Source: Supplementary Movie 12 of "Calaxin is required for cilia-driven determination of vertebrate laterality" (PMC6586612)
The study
Calaxin, encoded by Efcab1, is a calcium-binding protein associated with the dynein motors of cilia and flagella. The authors knock out the gene in mice and zebrafish and examine the structure and motility of cilia and sperm flagella, and the fluid flow that cilia drive.

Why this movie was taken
It is one of a pair (Movies 11 and 12) on fluid flow driven by cilia of the brain ependyma. From the order of the pair it is most likely the Efcab1-/- (knockout) animal, with Movie 11 as the control, but neither caption nor frames state the genotype. Ependymal tissue was prepared as 150 µm brain slices exposing the lateral ventricle epithelium, from 13 to 17-week-old mice. Fluorescent beads, 1 µm wide, were added to the medium to trace flow; they report fluid movement, not a protein. Single grey-scale panel. The methods give 200 frames per second with a 20× objective for flow recordings; the timing of this file is not stated. A scale bar is drawn but its length is not given.

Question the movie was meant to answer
How do beads in the fluid move near the ependymal cilia, in direction and speed?

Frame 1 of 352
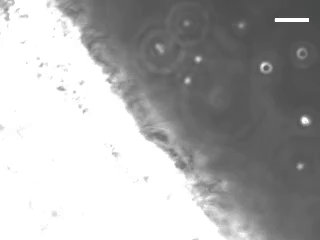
Ependymal cells line the lateral ventricle as a single epithelial sheet, and each multiciliated cell carries a tuft of motile 9+2 cilia that reaches into the fluid. In each cilium, dynein arms slide neighbouring doublet microtubules to bend the shaft. Outer-arm dyneins mainly set beat frequency and power, and inner arms shape the bend. When the tufts share a planar orientation, their asymmetric strokes add up to a current along the wall, which in the living brain helps move cerebrospinal fluid close to the surface. In sea squirts calaxin tunes outer-arm dynein with calcium, and in zebrafish sperm it stabilises the docking of that dynein on the doublets (PMC10139691), so losing it could weaken or misdirect this current. This slice is probably from the knockout, though its genotype is not stated.

Here the thick slice, overexposed, ends in a ragged fringe reaching roughly half to four-fifths of a scale bar into the fluid; its streaky tufts are most likely ependymal cilia, so the cells appear to have built them. About ten tracer beads lie in the fluid beyond, some as sharp points and others as defocused rings, so they sample several depths and distances from the cilia. One frame cannot show beating or flow. Bead paths will, with drift along the wall indicating ciliary pumping and random jitter indicating Brownian motion alone.

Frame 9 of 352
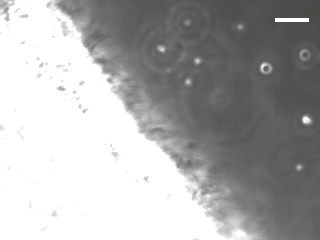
The ependymal cilia are beating, so dynein is still bending their axonemes. Over these eight frames the tufts along the ventricular surface repeatedly change shape: a dense bundle midway along the wall flattens and spreads, and the fringe beside it fans further into the fluid. The slice behind stays fixed, so the cilia are moving rather than the tissue. This strengthens the earlier identification of the fringe. If the file keeps the 200 frames per second of the methods, about 40 ms has passed, too little here to establish a beat frequency or separate power from recovery strokes.

That motion has not yet produced an obvious current. Each bead moves only a small fraction of the scale bar, and neighbours go different ways, with at most a slight shared bias along the wall. Brownian motion probably dominates at this interval. The cilia may be pumping weakly, or their strokes may be poorly aligned, but a slow drift would need longer tracks to emerge.

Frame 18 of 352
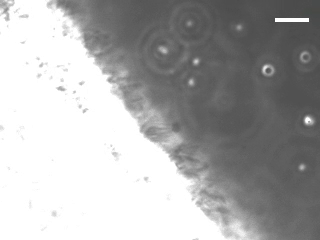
The beating ependymal cilia now look coupled to a slow, shared current. Since the last note, most beads, near and far from the wall, have moved the same way along it, from the sharply retreating end of the slice face toward the other, by roughly a twentieth of the scale bar. Two beads in mid-fluid barely progress. Each shift is only about twice a typical Brownian step over so few frames, so no single bead shows flow; the evidence is that most agree. Similar shifts far from the cilia also leave bulk drift of the medium possible, so ciliary pumping is not yet proven.

Along the wall, the tufts reshape gradually: midway, dense bundles open into separate curved shafts while neighbouring tufts hold different postures. A small dark round body now appears at the tip of the opened midway tuft, probably a defocused bead or debris carried on the cilia, or shaft tips gathered together. Adjacent cells appear to be at different beat phases. At 200 frames per second this is about 45 ms, perhaps part of one cycle. The axonemes clearly bend, so any calaxin loss has not abolished motility here.

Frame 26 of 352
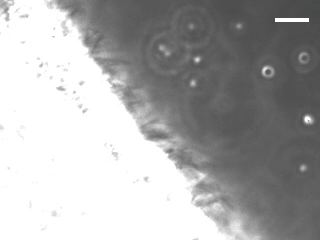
The ependymal tufts are still in mid-stroke, and the beads show both drift and jitter. Midway along the wall, separate shafts gather progressively into one thick, bent bundle, the dark body at their tips drops from view, the next tuft rises into an arched fan and, further up, long shafts reach straight into the fluid. Dynein is thus bending neighbouring tufts through different postures. None clearly returns to its starting shape, so a beat frequency cannot be read yet.

Several of the beads nearest the cilia advance along the wall, by up to about a tenth of the scale bar, although others there hold their place or slip back slightly. The distant beads scatter with almost no net drift. Over eight frames a freely diffusing bead here takes random steps of about 3% of the scale bar, so the distant scatter neither confirms nor rules out a slow current reaching that far. The contrast with the nearer beads is a hint, not proof, of stronger pumping close to the cilia. The close bead pair also separates into two points, one moving ahead along the wall while the other lags.

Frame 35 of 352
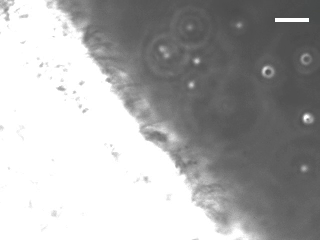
One ependymal tuft has now completed a beat. The dark midway bundle is back in the low, compact, curved posture it held at the start, having opened, reached outward and folded again, so its cycle takes about 35 frames, near 6 Hz if the file runs at 200 frames per second. Neighbouring tufts still differ in posture: the tuft below it loosens into fine, mottled shafts, and the sharp arch beyond spreads into a soft fan. Dynein therefore drives full bending cycles here, and adjacent cells are not in step.

The fluid shows little over these nine frames. Three beads near the cilia shift toward the wall by about 5% of the scale bar, others hold their distance, and the faint bead facing the tufts gains about 8% along the wall. These are one or two Brownian steps, so an inward flow or eddy between tufts is possible but not shown. Across all the frames so far the pattern is clearer: most beads have gained 12–24% of the scale bar along the wall, including some far from it, while a few have stayed in place. A slow current has thus been present from the start, with jitter on top.

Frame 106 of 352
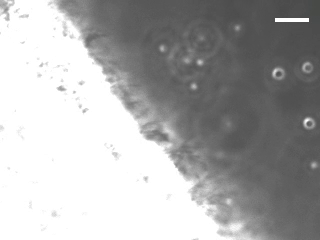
The ependymal cilia are beating rhythmically, but they move the fluid only slowly. The midway tuft repeats its posture: its shafts loosen, a straight bundle reaches into the fluid, then gathers and tips along the wall into the dark, curved form seen last time. Its 35-frame cycle has run about twice more, near 6 Hz at 200 frames per second, and the dark body shows at its tip in each open phase, so it probably rides on these cilia. Not every cell is this slow: shafts further up the wall reappear about every 19 frames, near 10 Hz, and the tuft just below takes about 29. Wild-type mouse ependymal cilia in room-temperature slices beat at about 11 Hz (PMC2791093). The midway rhythm could reflect weakened outer-arm dynein without calaxin, though the cell or slice health could also slow it, and genotype is unstated.

Over these cycles nearly every bead gains ground along the wall at the same average rate as before. Progress is uneven: most cover 5–25% of the scale bar, two beads from the upper cluster and the faint one facing the tufts almost half, while one that began beside a fast bead does not advance. Depth-dependent flow plus Brownian motion would explain that spread, but slow bulk drift remains possible. A bright point, probably a bead, comes into view at the lower tuft's edge and is not swept off.

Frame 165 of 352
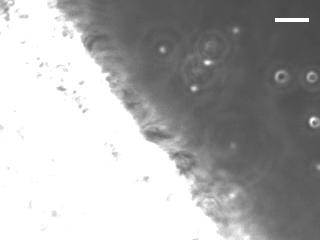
The midway ependymal tuft keeps its slow rhythm, and the cilia keep feeding a weak, lasting current. That tuft again loosens, straightens into the fluid and folds back into its dark bundle about every 35 frames, so its axonemes are neither stalling nor tiring, while its neighbours beat at their own, mostly faster, rates.

The suspended beads have advanced in the established direction by very different amounts: several sharply focused ones gain only 3–5% of the scale bar, no more than diffusion alone could produce, two ringed neighbours cover about 30–40%, and a faint bead facing the midway tuft about 60% while also moving toward the wall. Beads similarly far from the wall thus differ up to tenfold, which suggests flow layered by depth, plus Brownian motion, rather than uniform drift of the medium. The faint bead advances nearly twice as fast while that tuft is open as while it is folded, a hint of stroke-by-stroke pushing, though one bead over so few cycles cannot prove it.

The bright point at the lower tuft rocks back and forth without leaving, probably a bead caught among cilia.

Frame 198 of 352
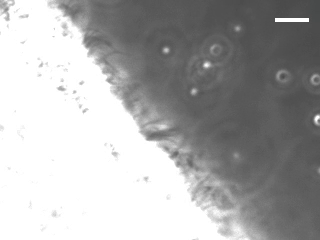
The midway ependymal tuft keeps its slow rhythm, but neighbouring cells are not locked to it. It opens, straightens into the fluid and returns to a dark folded bundle in about 34 frames. The tuft just below starts as a dark arch and ends as loose, mottled shafts, because its own cycle is shorter, about 29 frames. Cells with different beat periods cannot hold a fixed phase relation, and such poor coordination could waste some of the force the dyneins generate.

The current stays weak and uneven. Most beads gain about 5 to 20% of the scale bar, and three also move partly away from the wall. The faint bead facing the midway tuft gains about 30%: it stalls while that tuft is folded, advances as it opens and slows as it folds again. This repeat is consistent with stroke-by-stroke pushing, although other tufts may contribute.

The bright point at the lower tuft blurs step by step and by now is only a faint ring among the shafts. The bead has probably been moved out of the focal plane while still held in the tuft, so the cilia appear to shift it in depth as well as rock it.

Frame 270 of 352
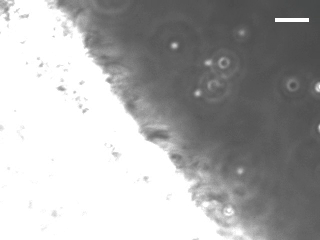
The midway ependymal tuft beats as slowly as before, its neighbours remain out of step, and the current they feed stays weak and uneven. The midway tuft again loosens, straightens and folds in about 35 frames, so dynein activity is sustained.

Three defocused beads gain about 35–50% of the scale bar along the wall, while the sharply focused bead nearest the upper wall moves mainly away from it and its neighbours advance little. This again favours depth-dependent flow plus Brownian motion over uniform drift.

The faint bead facing the tufts gains about 45%, but mostly early on. In this stretch it advances mainly while the midway tuft is folded and hardly at all while it is open, the reverse of what I saw before. That weakens the link to this one tuft. During the latest cycle it moves mainly toward the wall, then recoils slightly. Having drifted opposite the lower tufts, it is probably feeling their strokes more.

The bead at the lower tuft sharpens into a clear ring. It rocks to and fro while shifting along the wall by less than half a scale bar, which suggests it is loosely held among moving cilia rather than firmly attached.

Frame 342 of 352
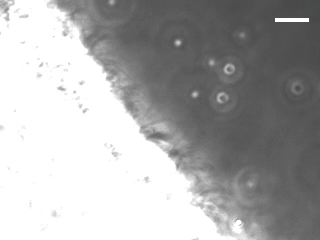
The midway ependymal tuft still beats about once every 35 frames, and part of the cilia's work goes into rocking the fluid rather than transporting it. Over the latest cycle the faint bead near the lower tufts drifts slightly inward, swings outward and along by about a quarter of the scale bar as the midway tuft straightens, then returns as that tuft folds, ending about a fifth of the scale bar from where it began. This rocking is much larger than the jitter of the other beads, so it is probably ciliary. It need not come from the midway tuft, which lies about three scale bars away; nearer tufts with similar but shorter periods are better placed to drive it.

Net flow stays slow and uneven in mid-fluid. That bead and one ringed bead gain about 45% of the scale bar along the wall since the last note, while three sharply focused beads barely advance. The fastest transport is right at the cilia: a dark round body, probably a strongly defocused bead or debris, passes along the outer edge of the lower tuft, covering about 70% of the scale bar in some 30 frames. The bead inside that tuft advances about 45% over the whole interval, in steps with pauses, as if handed on by the cilia but held back by them.

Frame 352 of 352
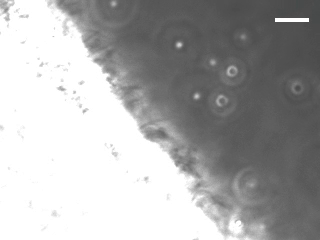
The ependymal tufts are still beating out of phase, and this short interval, under a third of the midway tuft's cycle, catches a modest shared push on the fluid. The midway tuft stays folded and dark, while the one just below sweeps down the wall from extended shafts into a loose, mottled bundle. Up the wall, other shafts emerge and reach into the fluid. Dynein is thus driving neighbouring cells through different strokes.

Five suspended beads, sharp and ringed alike, shift along the wall in the established direction by about 5–9% of the scale bar, against Brownian steps of about 3%. Their agreement suggests real flow rather than chance. It is too brief to overturn the large difference between fast and slow beads built up over earlier cycles. The farthest bead stays put, which argues against uniform drift. The faint bead makes little net progress, and the bead at the lower tuft pauses.

Overall, the cilia remain motile to the end and the flow is directed but slow and uneven. In the companion Movie 11, probably the control, beads close to the cilia travel about ten times farther per frame. That fits weak pumping after calaxin loss, but one slice of each and an unstated genotype cannot establish it.

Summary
Ependymal cells line the lateral ventricle and carry tufts of motile cilia. Dynein bends each axoneme, and asymmetric strokes aimed the same way push fluid along the wall. Here dynein kept the cilia beating throughout. From the first frame to the last the midway tuft opened, straightened and folded every 35 frames, near 6 Hz if the file plays at 200 frames per second (about 1.8 s in all). Other cells kept their own time: shafts further up the wall repeated about every 19 frames (near 10 Hz) and the tuft just below about every 29. Cells therefore differed in beat rate as well as posture.

The fluid carried a slow directed drift from the start, averaging about 0.3% of the scale bar per frame over frames 1–35 and at nearly the same rate afterwards; over the shortest intervals Brownian steps hid it. A bead facing the tufts also advanced, stalled and recoiled more than diffusion explains, so the cilia both rock and transport the fluid. In Movie 11, probably the control, beads near the cilia moved about ten times farther per frame, although its clearest beat rhythm, about 20 frames, resembles the faster tufts here. Weak flow here is thus unlikely to come from beat frequency alone, if both files share one frame rate.

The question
The movie answers this partly. Beads move mainly along the ciliated wall in one shared direction, but at very different speeds. Over the whole movie, two ringed beads cover about 1.9 and 2.4 scale bars and the faint bead facing the tufts about 2.7, a third ringed bead about 1.1, while four sharper beads gain only about 0.3–0.6. If recorded at 200 frames per second, that spans roughly 0.2–1.5 scale bars per second; in Movie 11, beads near the cilia cross a scale bar in only 11–14 frames. The kymograph, through one bead far from the wall, shows wobble with little net progress before it leaves the line near frame 170. Direction and slowness relative to Movie 11 are clear; absolute speed and genotype effect are not.

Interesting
1. Two beads almost overlapping at frame 1 separate, and one travels about four times farther. The flow is probably layered in depth, perhaps because different cilia lie above or below the focal plane. I am fairly confident of the unequal speeds, less so of the cause. Three-dimensional bead tracking, repeated with cilia stopped, would test it.

2. Objects at the cilia behave differently from those in mid-fluid. One bead stays among the lower tuft's cilia from about frame 96, rocking, passing out of focus and creeping along the wall, while a dark body passes that tuft's edge in about 30 frames, faster than any tracked mid-fluid bead. Another dark body shows at the midway tuft's tip in every open phase, probably riding on it. Ciliary pushing may be strong locally yet reach the fluid poorly. Confidence is moderate; flow mapped against distance from the cilia would test it.

3. Neighbouring cells beat at different rates. The faint bead's rocking followed the midway tuft in some cycles and opposed it in others, so nearer tufts probably contribute. Mismatched rates, misaligned strokes or small stroke amplitude could each waste force; confidence in any one is low. Per-cell frequency maps, basal-foot orientation and stroke amplitude, in confirmed knockout and control slices, would distinguish these.

